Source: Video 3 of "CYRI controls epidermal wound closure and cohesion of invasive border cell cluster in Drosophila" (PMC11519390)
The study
The authors examine what CYRI does in single macrophages, in epidermal wounds and in migrating border cells. CYRI is thought to compete for active Rac1 with the WAVE regulatory complex, which activates the branched-actin nucleator Arp2/3. For wounds, they use a laser to destroy single cells in the epidermis of the dorsal abdomen of living pupae, 18 h after puparium formation.

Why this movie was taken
It tests the wound model itself, before CYRI is manipulated, by knocking down WAVE or Arp2/3 subunits. Four panels, left to right, each a different pupa: WT (wild type), wave RNAi, arp2 RNAi, arp3 RNAi. Greyscale shows Lifeact-EGFP, an F-actin marker, expressed in the epidermis with the A58-Gal4 driver. The yellow asterisk marks the ablated cell. Spinning-disc microscopy, one image every 30 s for 60 min; ablation starts at 0 min, and the printed clock runs from -00:30 to 59:30 (min:sec). Scale bars 50 µm.

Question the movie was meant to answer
Does knockdown of wave, arp2 or arp3 change actin behaviour in the cells around a single-cell wound, or the course of wound closure, compared with wild type?

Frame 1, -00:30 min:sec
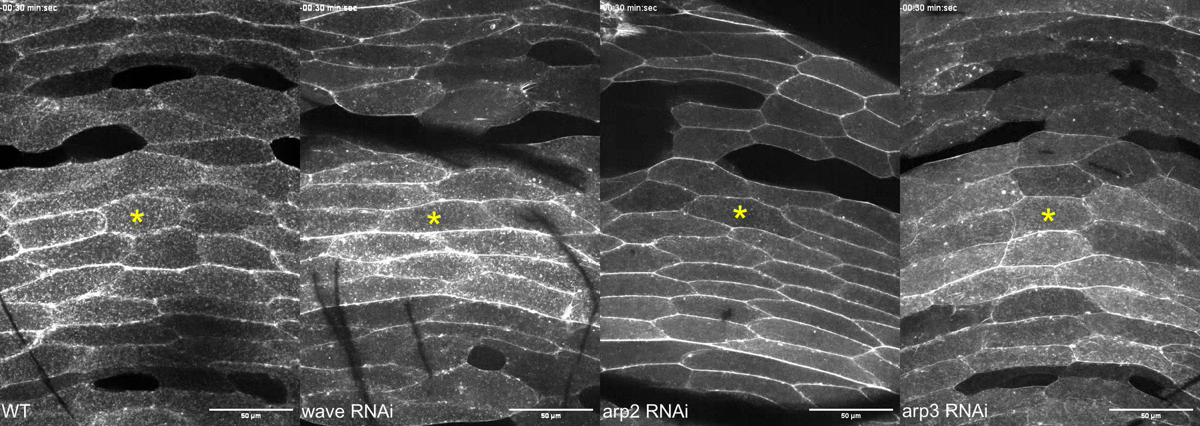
This is a living epithelium, the single-layered dorsal abdominal epidermis of the pupa, whose cells at this stage are probably the large, flat larval epidermal cells not yet replaced by histoblasts. Adherens junctions couple neighbours, and actin-myosin at the junctions carries tension across the sheet. Beneath each apical membrane lies a more dynamic cortex, where active Rac1 can switch on WAVE, which activates Arp2/3 to nucleate branched filaments. In other epithelia, cells around a wound combine a contractile actomyosin cable with branched-actin protrusions and close the gap together. Killing one cell here will test how far that response depends on WAVE and Arp2/3.

For now the marked cell and its neighbours are intact in all four pupae, and Lifeact outlines continuous junctions around elongated, tightly packed cells. Knockdown has therefore not dismantled the sheet. The resting cortex does differ: wild-type and wave RNAi cells carry dense actin puncta across their surfaces, arp3 RNAi cells show a finer speckle, and arp2 RNAi cells look nearly smooth between thin, sharp junctions. Loss of branched cortical actin could explain this, but with one pupa per genotype, differences in expression or focal plane could contribute. Uneven Lifeact between neighbours within one sheet probably reflects variable driver expression.

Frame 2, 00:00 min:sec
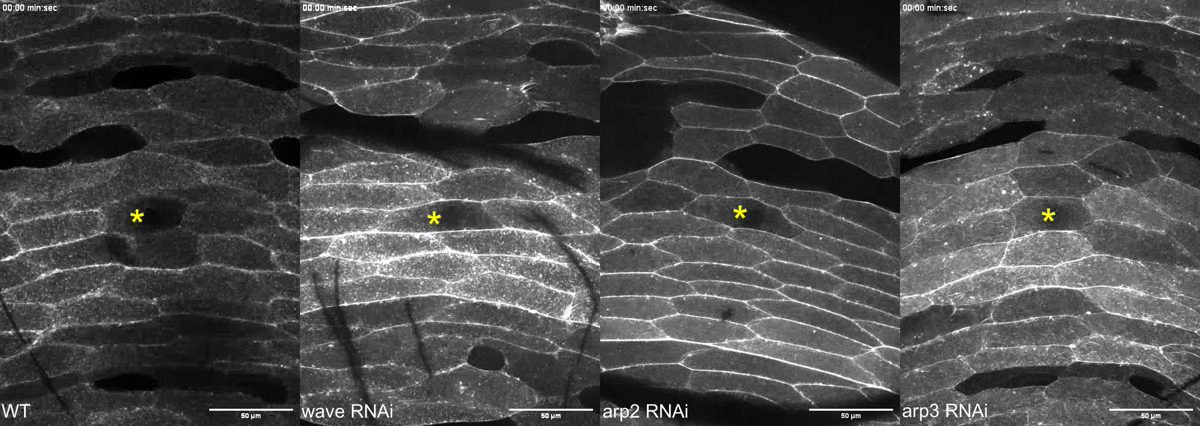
The laser has now hit the target cell in all four pupae, and its cortical actin is collapsing while the epithelium around it holds. Lifeact falls across much of the arp3 RNAi target. In wild type, wave RNAi and arp2 RNAi the deepest loss is a patch within the cell. Membrane rupture, with leakage of Lifeact-EGFP and breakdown of the cortex, probably explains this, though the laser may also bleach EGFP locally. Because all genotypes respond alike, this is most likely direct damage that does not require WAVE or Arp2/3.

In wild type, the neighbour below also loses signal at its end nearest the wound, perhaps from collateral damage or local actin disassembly. Wild-type puncta dim even far away, so focus or exposure has probably changed too. Neighbours have not yet built an actin ring, but the edges above and below the target have already drawn apart by roughly 0.5-1.5 µm in every pupa. This first small recoil is what a sheet under tension should do when one cell stops carrying its share.

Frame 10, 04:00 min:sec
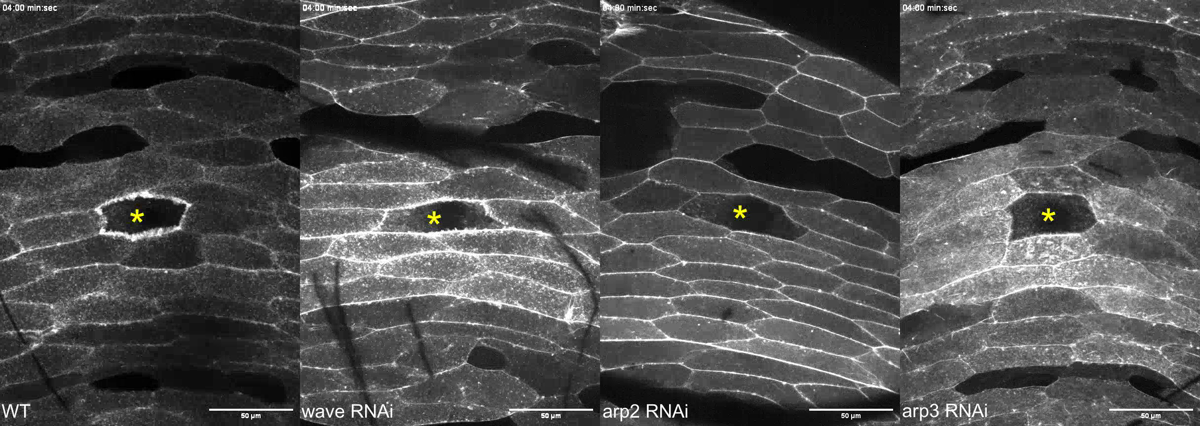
Neighbouring cells first recoil and then begin repair, and the genotypes diverge in both. In wild type and wave RNAi, the short axis of the gap widens by less than a tenth, and in wild type it has already narrowed back by 4 min. Arp2 RNAi edges draw apart by about a fifth and arp3 RNAi edges by almost a third, from about 20 to 26 µm, fastest between 1.5 and 2.5 min. Higher resting tension, or no prompt actin at the edge to resist it, could explain this; tension is not measured here.

Wild-type neighbours assemble F-actin along the wound edge within about 2 min, and by 4 min it forms a bright, nearly continuous ring with a ragged inner margin. That texture suggests branched, protrusive actin, perhaps with a contractile cable; Lifeact alone cannot separate them. Wave RNAi neighbours build a later, patchier band, so knockdown may be partial or other Arp2/3 activators may contribute.

Arp2 RNAi neighbours keep a thin edge with almost no enrichment. Arp3 RNAi neighbours do sense the wound: from about 3 to 3.5 min, actin patches and mesh spread across their surfaces, but no thick ring has formed yet. Formins or contractile flow could produce this.

The dead cell loses most of its remaining Lifeact. The dim patch in the lower wild-type neighbour refilled quickly, favouring transient bleaching.

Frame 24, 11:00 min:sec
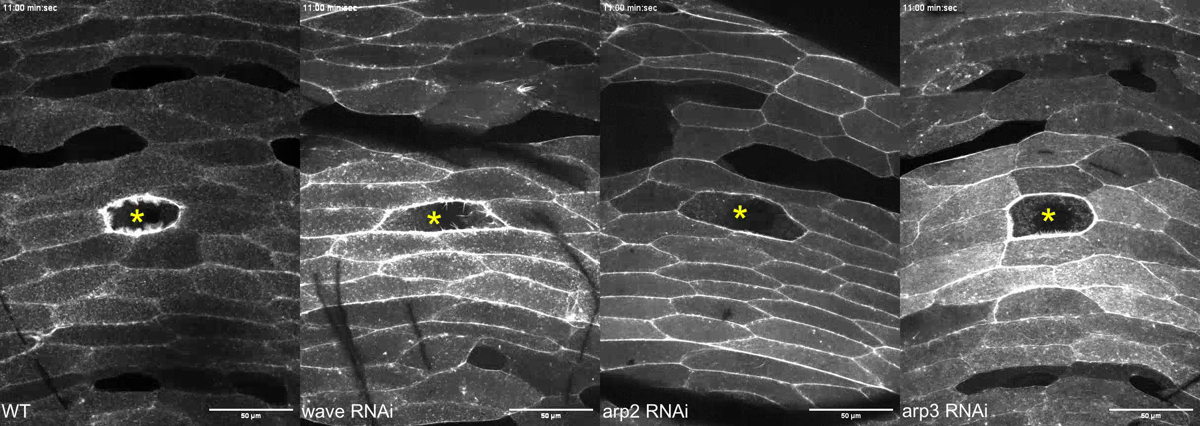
Wild-type neighbours have started to close the wound, while arp3 RNAi neighbours build a different actin structure. In wild type the ring broadens inward, keeps its ragged, toothed inner margin, and the open gap shrinks by about a third. This fits branched actin pushing cell edges over the dead cell. The ring as a whole also moves inward, so contraction probably contributes.

In arp3 RNAi, the surface patches fade between about 5 and 8 min as a smooth, thick band builds along the wound edge. Patch actin may flow into the band, or disassemble while formins build it. Recoil stops at about 6 min, once the band has begun to form, and the gap then shrinks by about a seventh while its far corners round off. That suggests tension in an actomyosin cable. Fine spikes on the lower edge resemble filopodia, which do not need a branched network.

Wave RNAi neighbours extend spiky strands into the wound from a patchy band. Arp2 RNAi neighbours gain only a thin, smooth rim, much weaker than arp3 RNAi, and their gap stays as wide as recoil left it; knockdown strength or Lifeact level may explain that difference.

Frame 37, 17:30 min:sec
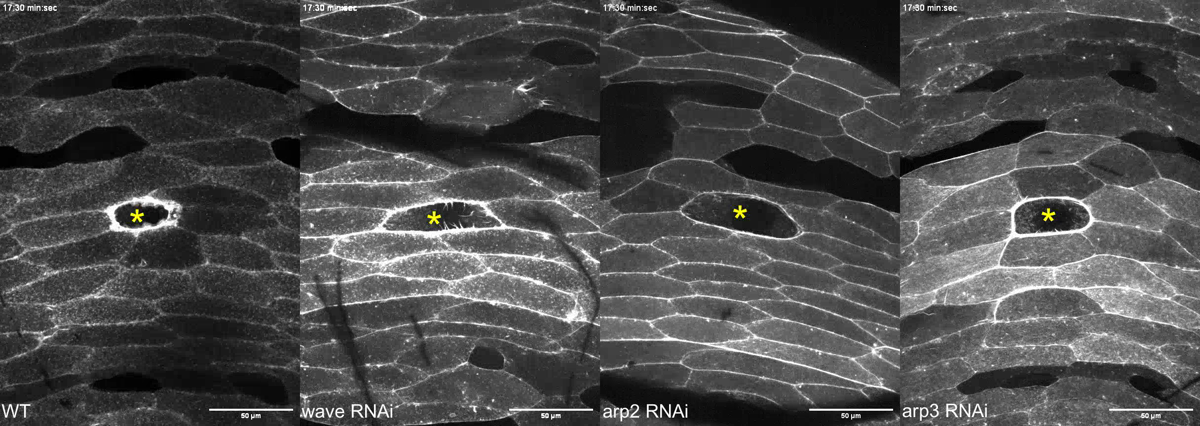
Wild-type neighbours keep advancing over the dead cell, and arp3 RNAi neighbours now close their wound too, apparently by contraction. In wild type, the broad actin ring keeps its irregular inner margin as the gap shrinks and the ring itself tightens. Surface actin is becoming sparse in some adjacent cells but not in distant ones, perhaps because it is being redistributed to the wound edge.

The arp3 RNAi band stays smooth and continuous while the wound loses about a quarter of its area and its corners round further, as expected if myosin tightens an actin cable. Its gap is larger, but it loses nearly as many square micrometres per minute as wild type, about 30-35. A smooth band can therefore close a wound briskly at this stage. The spikes on its lower edge become less conspicuous, so they are unlikely to drive this shrinkage.

Arp2 RNAi neighbours now thicken their rim, and the wound's pointed ends become rounder, although the gap remains large. Their response therefore resembles arp3 RNAi but is slower and weaker. Wave RNAi neighbours join their patches into a more continuous band while spikes still project inward, with little closure. This mixture could reflect partial knockdown or WAVE-independent actin assembly; Lifeact cannot identify the nucleators or show myosin.

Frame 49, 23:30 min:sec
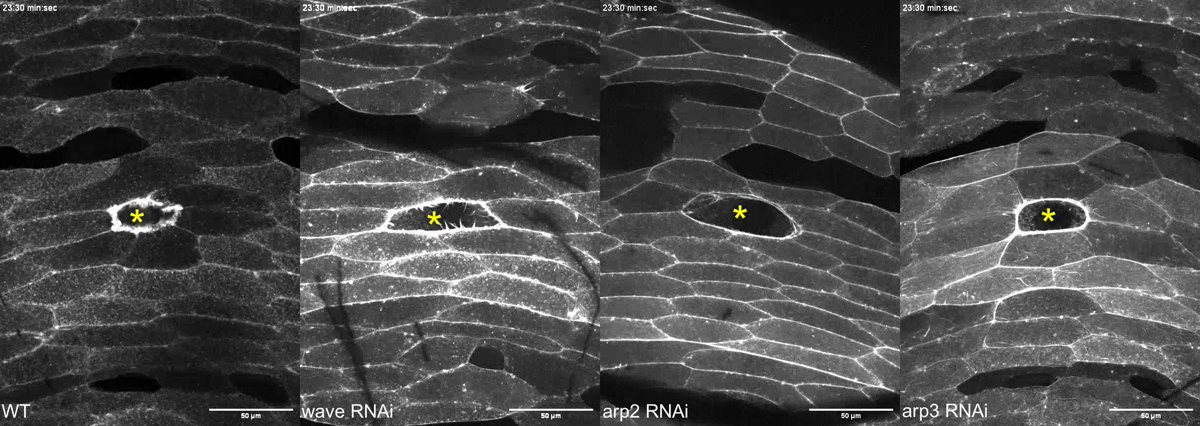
Wound-edge contraction continues steadily in arp3 RNAi, where the smooth, thick band shortens and narrows the gap by about another fifth while rounding its corners. Short actin fibres reach from the band's outer side into neighbouring cells, most clearly at the upper left and right. They may anchor the cable or feed actin into it. A few curved filaments also appear in cells just beyond, perhaps unbranched bundles visible against a sparse cortex.

Wild-type neighbours close little further: their ring becomes more uneven, with teeth on both sides, so the early advance has slowed. The edge is probably still remodelling rather than pushing forward evenly. For these minutes the arp3 RNAi wound therefore closes faster than the wild-type one.

In arp2 RNAi, the bright inner rim pulls away from the old cell outline at the pointed ends, suggesting that the edge is starting to draw inward there first. Wave RNAi neighbours keep long spikes, especially from the lower edge, yet the wound barely shrinks. These filopodia-like projections alone therefore do not produce rapid closure.

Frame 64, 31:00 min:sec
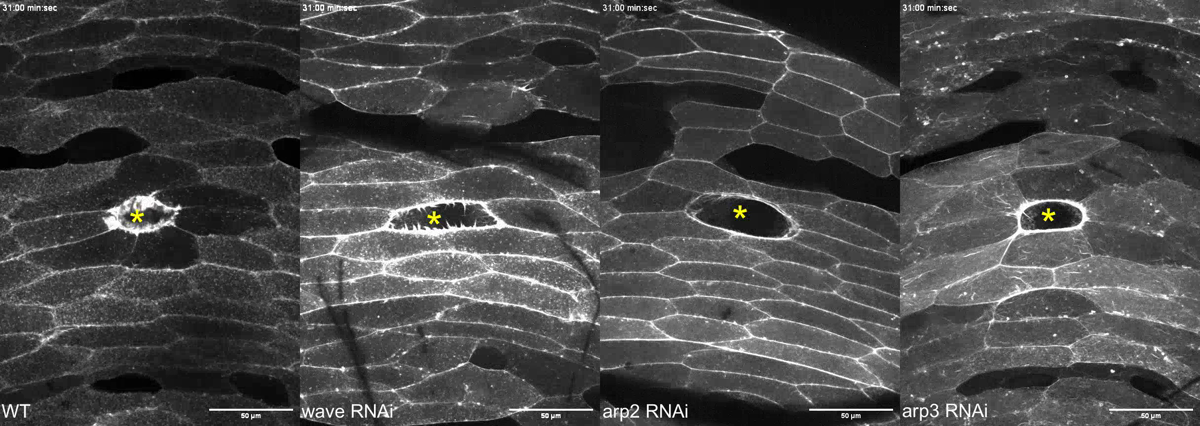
Wild-type neighbours now resume closing, pushing actin-rich material into the gap rather than simply tightening its rim. Lifeact builds up inside the ring from about 26 min, mainly from the upper edge, and by 31 min patches and a fainter mesh occupy much of the former dark space. Broad protrusions crawling over the dead cell would explain this, though some of the actin could lie above or below the junctions. The slowdown I noted earlier was therefore a pause.

Wave RNAi neighbours instead multiply their spikes, which now project from both edges like combs while the gap stays nearly as long. They can still make protrusions but apparently not broad sheets, perhaps because unbranched bundles predominate.

Arp3 RNAi neighbours keep tightening a smooth band, and the gap loses nearly another fifth, though more slowly than before; it is now well under half its size after recoil. More fibres radiate from its left shoulder, and curved filaments stand out in nearby cells, probably formin-built bundles. In arp2 RNAi, the rim thickens and draws in slightly, again resembling slow cable contraction.

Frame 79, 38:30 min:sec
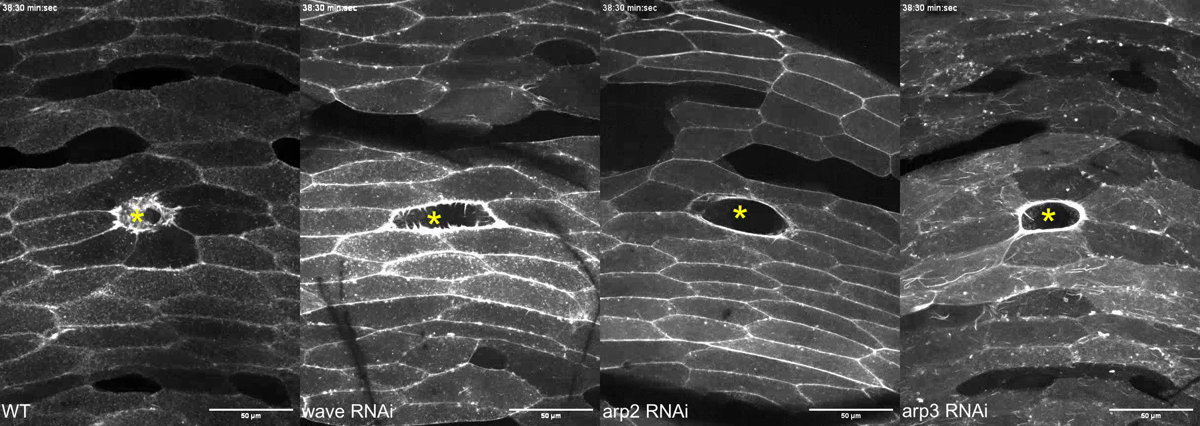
Wild-type neighbours continue to fill the wound from within. Their actin-rich material now forms a compact, rounder mesh around one dark, round opening, while short spikes radiate back into the surrounding cells. The former ring and its interior are merging as the brightest actin falls by about half. This is expected if protrusions from several neighbours meet over the dead cell, although Lifeact cannot show whether new junctions have sealed. The opening sits where the laser first caused the deepest loss.

Arp3 RNAi neighbours slow down: the smooth band stays thick, but the gap loses only about a tenth. The cable did most of its closing between about 8 and 30 min; tension in the surrounding sheet may now balance it. Meanwhile, long curved filaments lengthen and multiply in cells several rows away as nearby junctions fade. Actin freed from branched networks may feed formin-built bundles, but a focus shift could also reveal them.

Arp2 RNAi neighbours begin to close faster, drawing in their upper edge as well as the pointed ends. Wave RNAi neighbours bring their comb-like edges a little closer together, with the right end drawing inward, so that wound is now closing slowly.

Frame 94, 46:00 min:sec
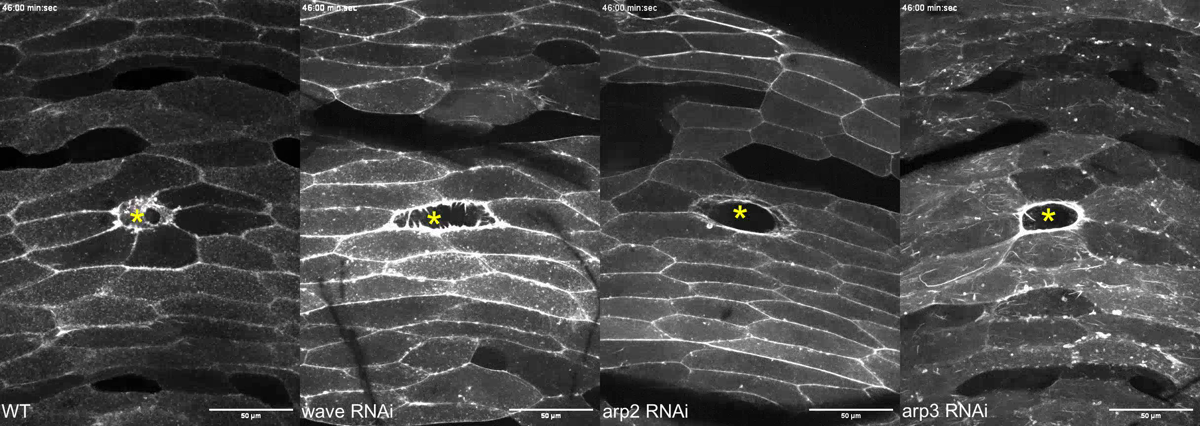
Wild-type neighbours now consolidate their repair instead of adding more actin. Their actin dims somewhat further, leaving a patchy mesh over the dead cell, with outward spikes and one round opening about 8 µm wide. This opening neither moves nor shrinks and coincides with the laser's first deep lesion, so it may be local damage or debris that cells cannot cover rather than a remaining free edge. Neighbour junctions stand out as they converge on the site, probably because closure is nearly complete; a sealed barrier cannot be judged from Lifeact.

Wave RNAi neighbours make their first link: near the left end, opposing spikes meet at about 39 min and thicken into a bridge. The edges there keep drawing together, by a further 2 µm or so, while the middle of the gap stays as wide. Spike contact may help pull edges together locally.

Arp2 RNAi neighbours now close fastest of all, and the gap loses more than a quarter of its area. The inner rim moves away from the old cell outline, especially along the upper edge, leaving faint actin between. The rim dims meanwhile, so advance does not require an ever-brighter cable. Arp3 RNAi neighbours keep their smooth band while the gap shrinks by under a tenth, with a filament projecting inside.

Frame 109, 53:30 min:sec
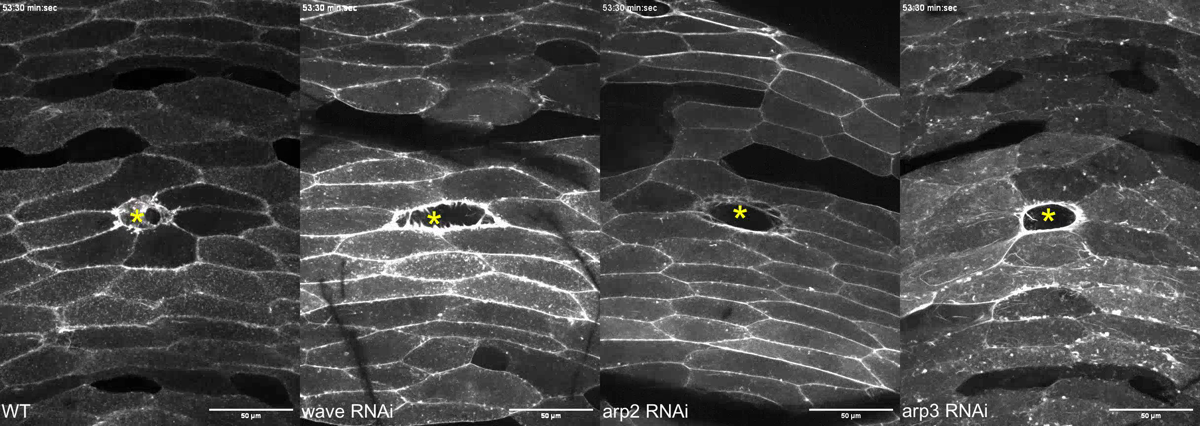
Wave RNAi neighbours now link across the other end of their wound: spikes at the right end merge at about 48 min into a slanting bridge that closes off a small triangular opening. With the earlier bridge near the left end, the wound becomes one large central gap between two small ones, so closure is working inward from the ends. Lifeact cannot show whether junctions form in the bridges.

Arp3 RNAi neighbours hold a thick actin band around a gap that still shrinks slowly, by under a tenth, while the surrounding sheet shows its junctions again. The long curved filaments fade between about 52 and 53 min, and continuous junctions sharpen in several cells by 53:30. Such a widespread, rapid exchange favours a focus shift, with the filaments probably lying at another depth. It weakens my earlier idea that actin freed from branched networks fed these bundles, although junctional reassembly could contribute.

Arp2 RNAi neighbours draw the gap in by nearly another fifth, along both axes, while their rim keeps dimming and faint, ragged actin remains between it and the old outline. Slow contraction probably continues with a modest cable. Wild-type neighbours change little: their patchy mesh and fixed round opening persist.

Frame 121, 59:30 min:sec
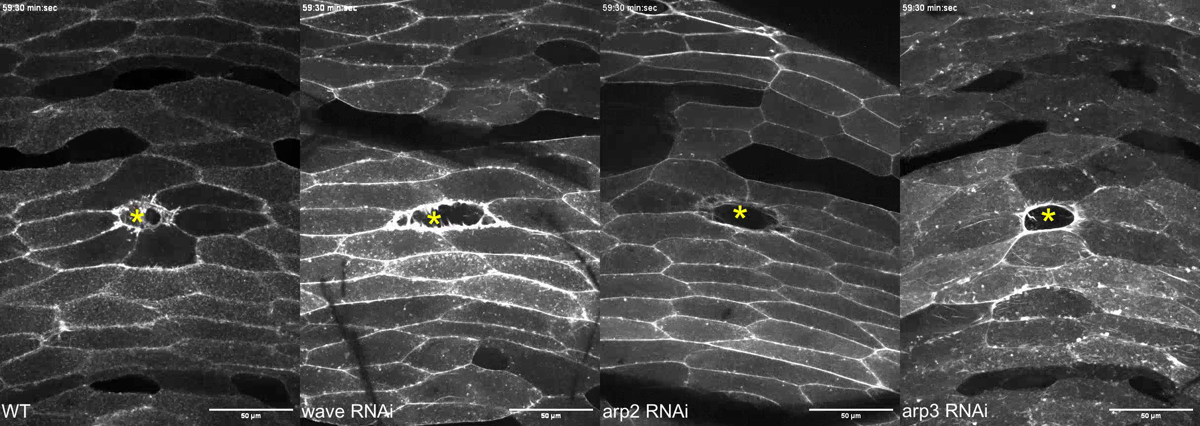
Wave RNAi neighbours consolidate their links: the bridges near both ends thicken, the small end openings shrink, and the large central gap loses about a tenth of its area. Filopodia-like contacts may be zipping the edges together from the ends, although Lifeact cannot show whether junctions form there.

The other wounds change little. Wild-type neighbours keep their patchy mesh, outward spikes and fixed round opening. Arp3 RNAi neighbours hold a thick, smooth band around an open gap and arp2 RNAi neighbours a dim rim; both gaps still shrink by about a tenth.

Across the hour, every knockdown still sensed the wound and built actin, but only wild-type cells filled most of the gap with an actin mesh. The smooth arp3 RNAi band removed about 70% of the area opened by recoil and the arp2 RNAi rim nearly two-thirds, so cable-like contraction alone achieves much closure; the wave RNAi gap shrank by about half. This supports WAVE and Arp2/3 driving the broad, gap-filling protrusions rather than all edge movement, though each genotype is represented by one pupa.

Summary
The pupal abdominal epidermis is a sheet of junction-coupled cells that repairs the loss of one cell by reorganising F-actin in the surviving neighbours. Ablation at 0 min made the target lose cortical Lifeact in all four pupae, and the edges recoiled: the short axis widened by less than a tenth in wild type and wave RNAi, by about a fifth in arp2 RNAi and by about a third in arp3 RNAi. By 4 min, wild-type neighbours had built a bright, ragged ring. It closed more than half of the gap by 17:30, paused around 23:30, then from about 26 min filled with actin mesh, probably as protrusions crawled over the dead cell. One round opening, at the laser's first deep lesion, stayed about 8 µm wide from about 40 min to 59:30.

Arp3 RNAi neighbours showed transient surface patches from about 3 min, then by 11 min a smooth band. It closed the gap steadily from about 8 to 30 min, then slowed, removing about 70% by 59:30. Arp2 RNAi neighbours built a weaker, later rim that moved in mainly after 35 min and removed nearly two-thirds. Wave RNAi neighbours formed a patchy band and comb-like spikes, which joined into bridges near the left end at 39 min and the right end at 48 min. The smooth bands are probably contractile cables, although myosin was not imaged.

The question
Partly. In these pupae, each knockdown changed both wound actin and closure. At 11:00, the ragged wild-type ring contrasts with wave RNAi spikes, a thin arp2 RNAi rim and a smooth arp3 RNAi band. At 46:00 and 59:30, wild type is nearly filled, whereas every knockdown keeps an open gap. Closure was altered rather than abolished: between 11:00 and 17:30 the arp3 RNAi gap lost area about as fast as wild type, but it started larger and was not filled by mesh. This supports WAVE and Arp2/3 driving gap-filling protrusion, with contraction able to act without it. The movie shows one pupa per genotype, without knockdown levels. Target cells were similar in size, but arp2 and arp3 RNAi wounds became larger through recoil. Lifeact cannot identify branched actin or prove sealing, and eventual closure lies beyond the hour.

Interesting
1. Wave RNAi neighbours make long spikes, whereas arp2 and arp3 RNAi edges stay mostly smooth (23:30, 46:00). Residual Arp2/3 activity may support spikes once WAVE is reduced; in mouse melanoma cells lacking the WAVE complex, Rac and Cdc42 can still drive Arp2/3-dependent protrusions (PMC9511706). The difference is clear here; the cause is uncertain. Test with several RNAi lines, knockdown measurements, and co-depletion of arp3, Ena or formins with wave.

2. Wild-type cells touching the wound lose surface actin, by up to about half between 4 and 31 min, while a distant cell stays steady. They may divert a limited actin or Arp2/3 pool to the edge. I am fairly sure of the dimming, less of the reason, since flattening could contribute. Test with z-stacks, a membrane marker and photoconvertible actin.

3. Arp2 and arp3 RNAi wounds recoil much further than wild type (by 4 to 6 min). Branched actin may lower resting tension, or the prompt wild-type ring may hold the edge. The widening is measured; the cause is a guess. Test by cutting single junctions and imaging myosin.

4. The arp2 RNAi rim separates from the old cell outline, leaving faint actin between (46:00). Neighbours may slide thin edges over the dead cell, or its remnants may persist there. Both are guesses. Test with mosaic membrane labelling, E-cadherin and myosin markers.

